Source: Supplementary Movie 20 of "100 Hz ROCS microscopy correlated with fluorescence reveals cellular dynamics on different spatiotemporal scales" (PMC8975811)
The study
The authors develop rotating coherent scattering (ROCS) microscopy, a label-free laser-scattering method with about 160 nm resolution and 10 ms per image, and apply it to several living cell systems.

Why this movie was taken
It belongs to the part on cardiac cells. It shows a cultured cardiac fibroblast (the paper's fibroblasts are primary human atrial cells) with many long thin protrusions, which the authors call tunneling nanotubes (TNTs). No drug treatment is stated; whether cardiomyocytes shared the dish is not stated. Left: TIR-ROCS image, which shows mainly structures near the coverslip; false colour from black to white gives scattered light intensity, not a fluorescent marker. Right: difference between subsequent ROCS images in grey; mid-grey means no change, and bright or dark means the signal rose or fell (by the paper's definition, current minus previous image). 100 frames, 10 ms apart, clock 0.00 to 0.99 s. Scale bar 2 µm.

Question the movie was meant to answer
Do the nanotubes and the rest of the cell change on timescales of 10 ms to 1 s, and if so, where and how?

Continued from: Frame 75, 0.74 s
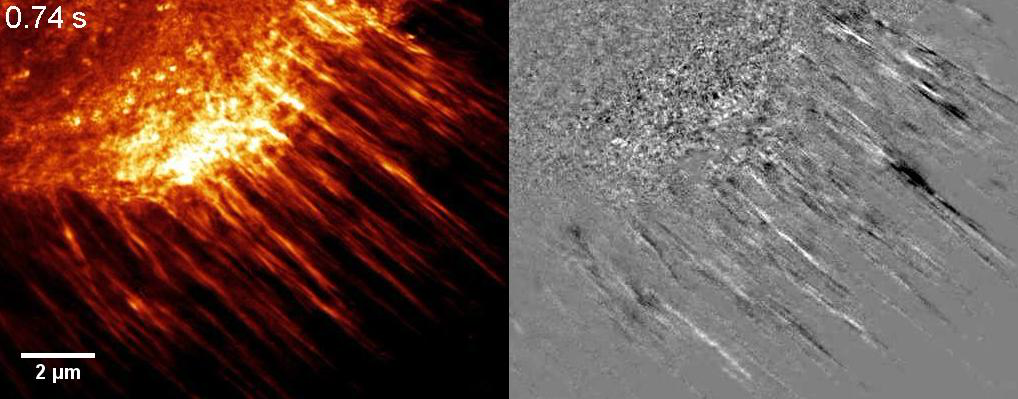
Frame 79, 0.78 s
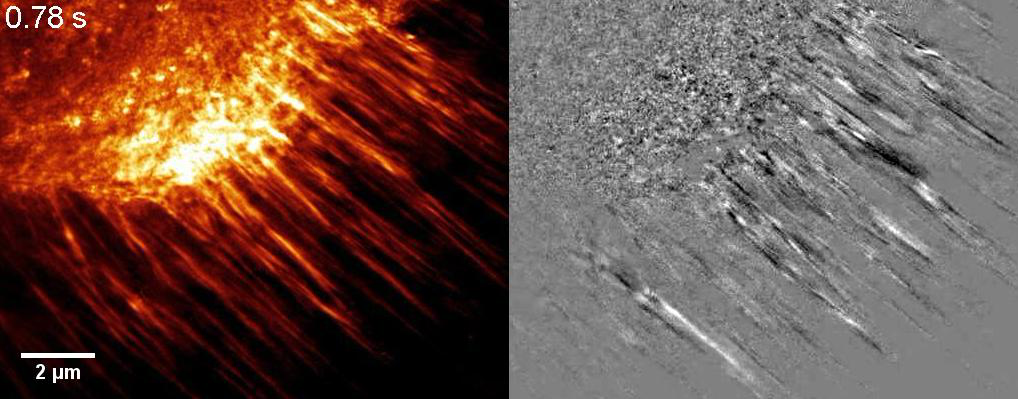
The protrusions are still bending about fixed courses, and opposed spans on the weak-point tube again meet at nearly the same place. The weak point reverses at successive steps: the difference shows loss at 0.74 s, gain at 0.75 s and a smaller loss at 0.76 s. At 0.77 s the shaft nearer the cell gains, the weak point itself is mixed and the stretch just beyond it loses. At 0.78 s these signs largely swap, with a loss some 2 µm long and gain beyond it. The boundary between them lies about 3.4 µm from the margin in the first step and 3.6 µm in the second, close to where it lay at 0.34 and 0.35 s. A persistent contact, a crossing of strands or a fixed interference pattern could hold it there, while spans on either side bend.

At the nearby margin, a patch roughly 0.5 µm across dims at 0.76 s, as the weak point also loses, and partly recovers at 0.77 s, probably a brief displacement of the cortex or an organelle. The flank protrusion gains in two successive differences, most strongly at 0.78 s along about 3.5 µm, consistent with a long, loosely held span relaxing more slowly. The margin holds, and no shaft visibly grows.

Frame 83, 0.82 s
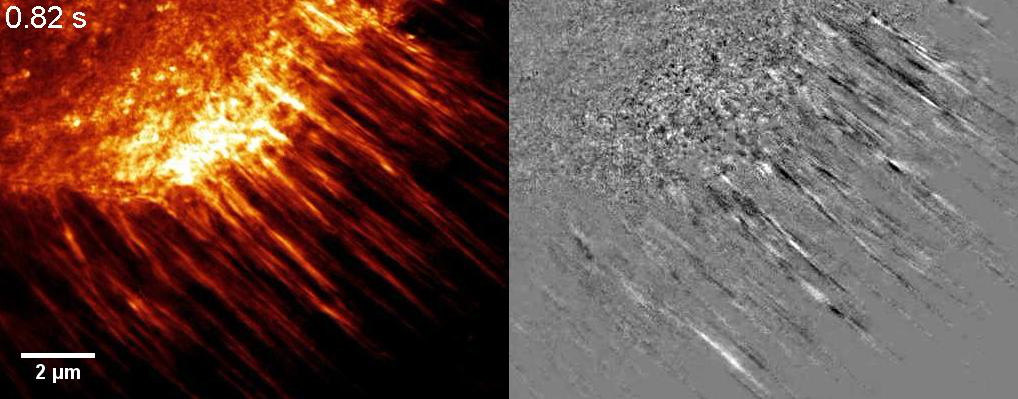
The protrusions are still bending about fixed courses, and the weak-point tube passes from a strong bout into a quieter spell. In the difference panel the weak point gains over about 1 µm at 0.79 s and loses strongly at 0.80 s, with gains on the spans to either side. At 0.81 s the change is weaker, and by 0.82 s only a compact gain-loss pair remains. Large swings that subside without a steady rhythm again favour thermal bending; a brief change in contact with glass or a neighbour could also damp them.

The flank protrusion loses scattering along some 3.5 µm at 0.79 s, while the adjacent shaft that carries the stationary bright spot gains over about 1.5 µm beside it. Two tubes lying side by side can therefore move oppositely, either independently or by trading height where they touch. The flank protrusion is nearly quiet at 0.81 s, then mainly its outer stretch gains at 0.82 s, so it probably carries shorter bends as well as its usual whole-length one. The margin holds, and no shaft visibly grows or withdraws.

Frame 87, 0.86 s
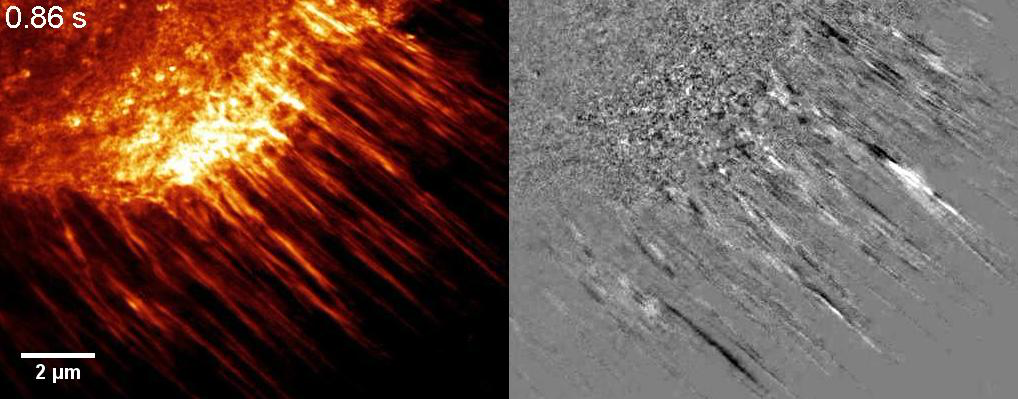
The weak-point tube ends its quiet spell with a new strong bout, and this time the nearby margin changes too. A compact gain with loss beyond it at 0.83 s reverses at 0.84 s, with the boundary again about 3.5 µm from the margin. At 0.85 s the gain is broader and starts nearer the cell, and at 0.86 s a loss of about 0.8 µm adjoins a strong gain of some 2 µm outward. Their boundary now lies about 1 µm nearer the cell, at a site where spans also met at 0.74 and 0.75 s. The tube thus seems to use a few recurrent pivots, or crossings between strands, in turn.

In that last step a patch of margin about 0.5 µm across, some 3 µm inward and roughly in line with this tube, also gains. Nearly the same part of the margin dimmed as the weak point dimmed at 0.76 s. A brief cortical displacement may have tugged or tilted the tube, but two coincidences could be chance, and other strong bouts had no such partner.

The flank protrusion's outer 3 µm loses at 0.83 s, gains at 0.85 s and loses strongly at 0.86 s. The bright spot on the adjacent shaft gains at both 0.85 and 0.86 s, so it does not consistently oppose the flank protrusion. No shaft visibly grows or withdraws.

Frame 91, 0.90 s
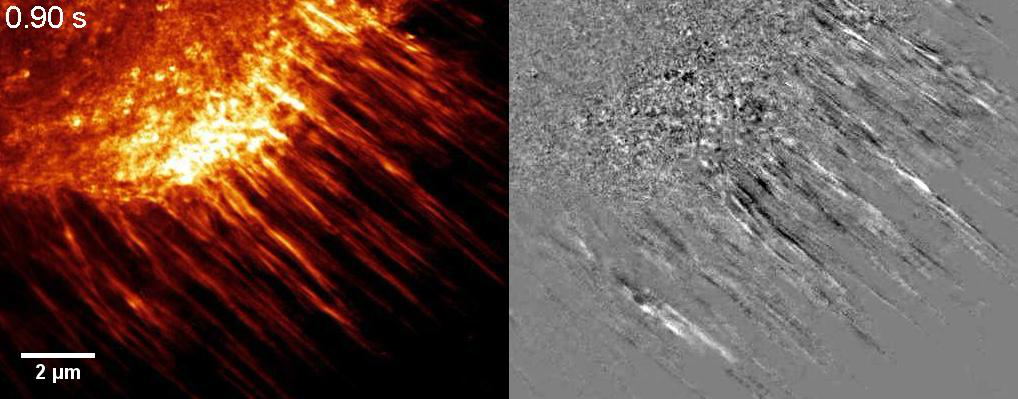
The protrusions are still bending about fixed courses, and the weak-point tube follows its strong bout with a slower relaxation. The stretch that gained at 0.86 s loses scattering in three successive differences: over about 1 µm at 0.87 s, as part of a patchy loss some 4 µm long at 0.88 s, and more weakly at 0.89 s. It gains again at 0.90 s. Whole-length and short bends probably relax at different rates here, and the long loss has no clear partner patch at the margin, which weakens the cortical tug I suggested at 0.86 s.

Near the dense margin, several neighbouring roots gain at 0.89 s, and much of that group loses at 0.90 s with gains interleaved. Brief coupling through cortex or fluid remains possible, with sideways motion mixed in.

The flank protrusion's outer stretch gains at 0.87 s, loses at 0.88 s, goes nearly quiet, then gains strongly over roughly 3 µm at 0.90 s. No shaft visibly grows or withdraws.

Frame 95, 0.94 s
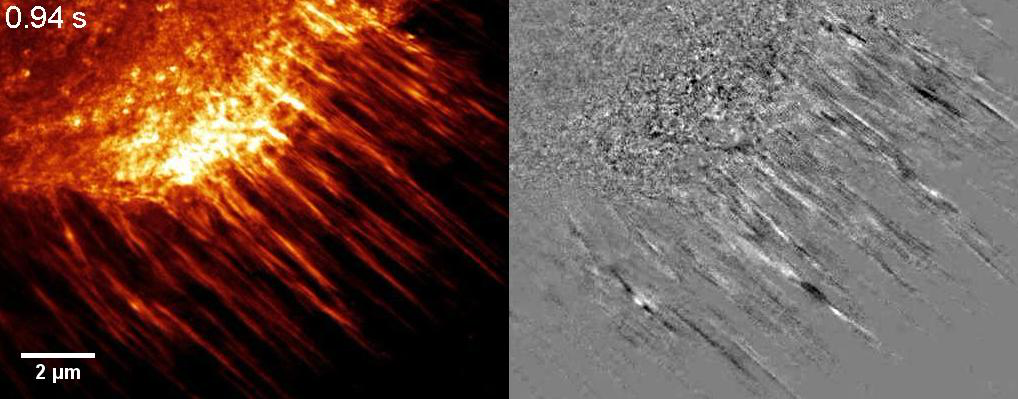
The protrusions are still bending about fixed courses, and two shafts on the flank briefly move oppositely where they lie side by side. The stationary bright spot gains scattering while the outer 2 µm or so of the neighbouring flank protrusion loses at 0.92 s. Both signs swap at 0.93 s and swap back at 0.94 s. Three opposed steps could reflect contact or a crossing beside the spot, but the spot sits on a different shaft and both gained together at 0.72 and 0.85 s, so chance remains a good explanation. Cargo in the spot would not explain the change along micrometres of the other shaft.

The weak-point tube relaxes more slowly: parts of the stretch that gained at 0.90 s lose scattering over the next three differences, while a short span just beyond gains at 0.93 s and a site slightly farther out at 0.94 s, as expected of overlapping bends.

Near the dense margin, a root and some 2.5 µm of shaft gain at 0.92 s and lose at 0.93 s. At 0.94 s a neighbouring shaft shows gain, loss and gain outward, so segmented bending is common here. No protrusion visibly grows or withdraws.

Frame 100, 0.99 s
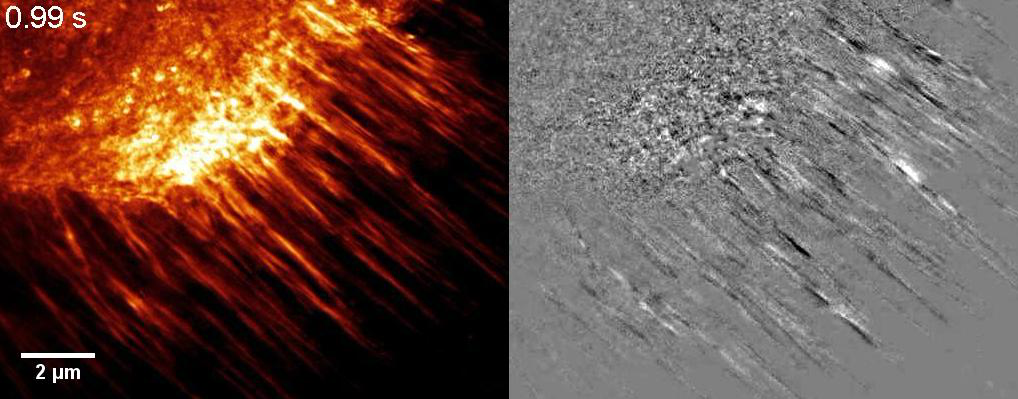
The protrusions are still bending about fixed courses as the record ends. The weak-point tube breaks into alternating gains and losses from near its root outward at 0.95 s. At 0.96 s the weak point gains while the stretch beyond loses. A weaker step follows, then a strong loss at 0.98 s and a gain over about 1 µm at 0.99 s, which is the step just beyond the last image shown.

Several neighbouring shafts farther along the margin gain at 0.95 s, mostly lose at 0.96 s and gain over some 3 to 4 µm at 0.97 s, so bouts can be shared locally. Coarser patches also change in the margin at 0.98 and 0.99 s, probably brief cortical shifts, while the flank protrusion is quieter.

Over the full second, motion concentrates in the shafts, with rarer bouts at the roots. Thermal bending of tethered tubes is the simplest account of the fast part, though weak active forces remain possible. A slower change also stands out: the curved root and the first micrometre of its shaft end about a quarter dimmer than over the first 0.2 s, without shifting sideways, while the whole field keeps its brightness. It may have lifted slightly from the glass or lost material. No net growth, retraction or clear cargo transport is visible.

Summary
A cardiac fibroblast holds the coverslip with a dense margin and extends dozens of thin, nearly parallel protrusions, which the authors call nanotubes. No partner cell is visible, so filopodia or retraction fibres remain possible. From 0.00 to 0.99 s the root positions, courses and visible ends of the protrusions stay put, yet stretches of about 0.5 to 4 µm gain and lose scattering between 10 ms images. One long tube's weak point swings in irregular bouts (0.34–0.38, 0.70–0.74, 0.86 s), with opposed neighbouring spans that meet at a few recurrent sites. A flank protrusion changes mostly as one piece about 3.5 µm long and can stay bright for about 100 ms (0.32–0.42 s). Roots and nearby margin sometimes join in (0.24, 0.51, 0.58, 0.76 s), and one curved root slowly loses about a quarter of its scattering. The cell body shows mainly fine-grained change. Thermal bending of slender, tethered tubes probably explains the fast part: the reversals are too fast and extensive for motor transport, mostly unsynchronised, and far quicker than the active sweeping or spinning of filopodia reported elsewhere, below about 0.2 Hz (PMC8960877). Weak active forces could contribute.

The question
Yes: the movie answers where and when clearly, but how only partly. Protrusions change within 10 ms in nearly every difference image, including 0.00, 0.38, 0.58 and 0.78 s; each difference shows the step to the next image. Timescales differ: the weak point keeps almost no memory after 10 ms, the flank protrusion holds displacements for tens of milliseconds to about 100 ms, and the curved root changes over the whole second. Roots and margin change more rarely in coarse patches, while the cell body shows fine-grained change, partly noise. The brightest margin may look quiet because its signal is clipped. No net growth or retraction appears between 0.00 and 0.99 s. Scattering cannot separate height, sideways motion and interference.

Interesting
1. On the weak-point tube, boundaries between gaining and losing spans cluster about 2.6, 3.5 and 4.2 µm from the margin throughout the second, with almost none near 3 µm. The weak point and the stretch beyond the last boundary usually change together (correlation 0.78), while the shaft nearer the cell tends weakly the other way (about -0.3). Contacts with the glass, crossings of overlapping strands or a fixed interference pattern could do this. The sites are clear; their cause is uncertain. Simultaneous height and lateral tracking, with faster imaging, would test it.

2. The curved root ends about a quarter dimmer than it began, with a drop near 0.62 s that is not recovered, and without moving sideways. It may have lifted from the glass, thinned or lost dense material; I am confident of the dimming but not of its cause. Longer recordings with labelled membrane, actin and adhesions, at two illumination depths, would distinguish these.

3. Neighbouring roots or shafts sometimes change together briefly (0.42, 0.95–0.97 s), occasionally with margin patches (0.58, 0.76 s), but the weak point, curved root and flank protrusion are uncorrelated over the record. The stationary bright spot beside the flank protrusion, on an adjacent shaft, opposed it for three steps (0.92–0.94 s) but not in general. Local coupling through cortex, contact or fluid is possible, as is chance; my confidence is low. Cross-correlating many tubes over longer recordings, with and without myosin inhibition or ATP depletion, would test for coupling and active forces.

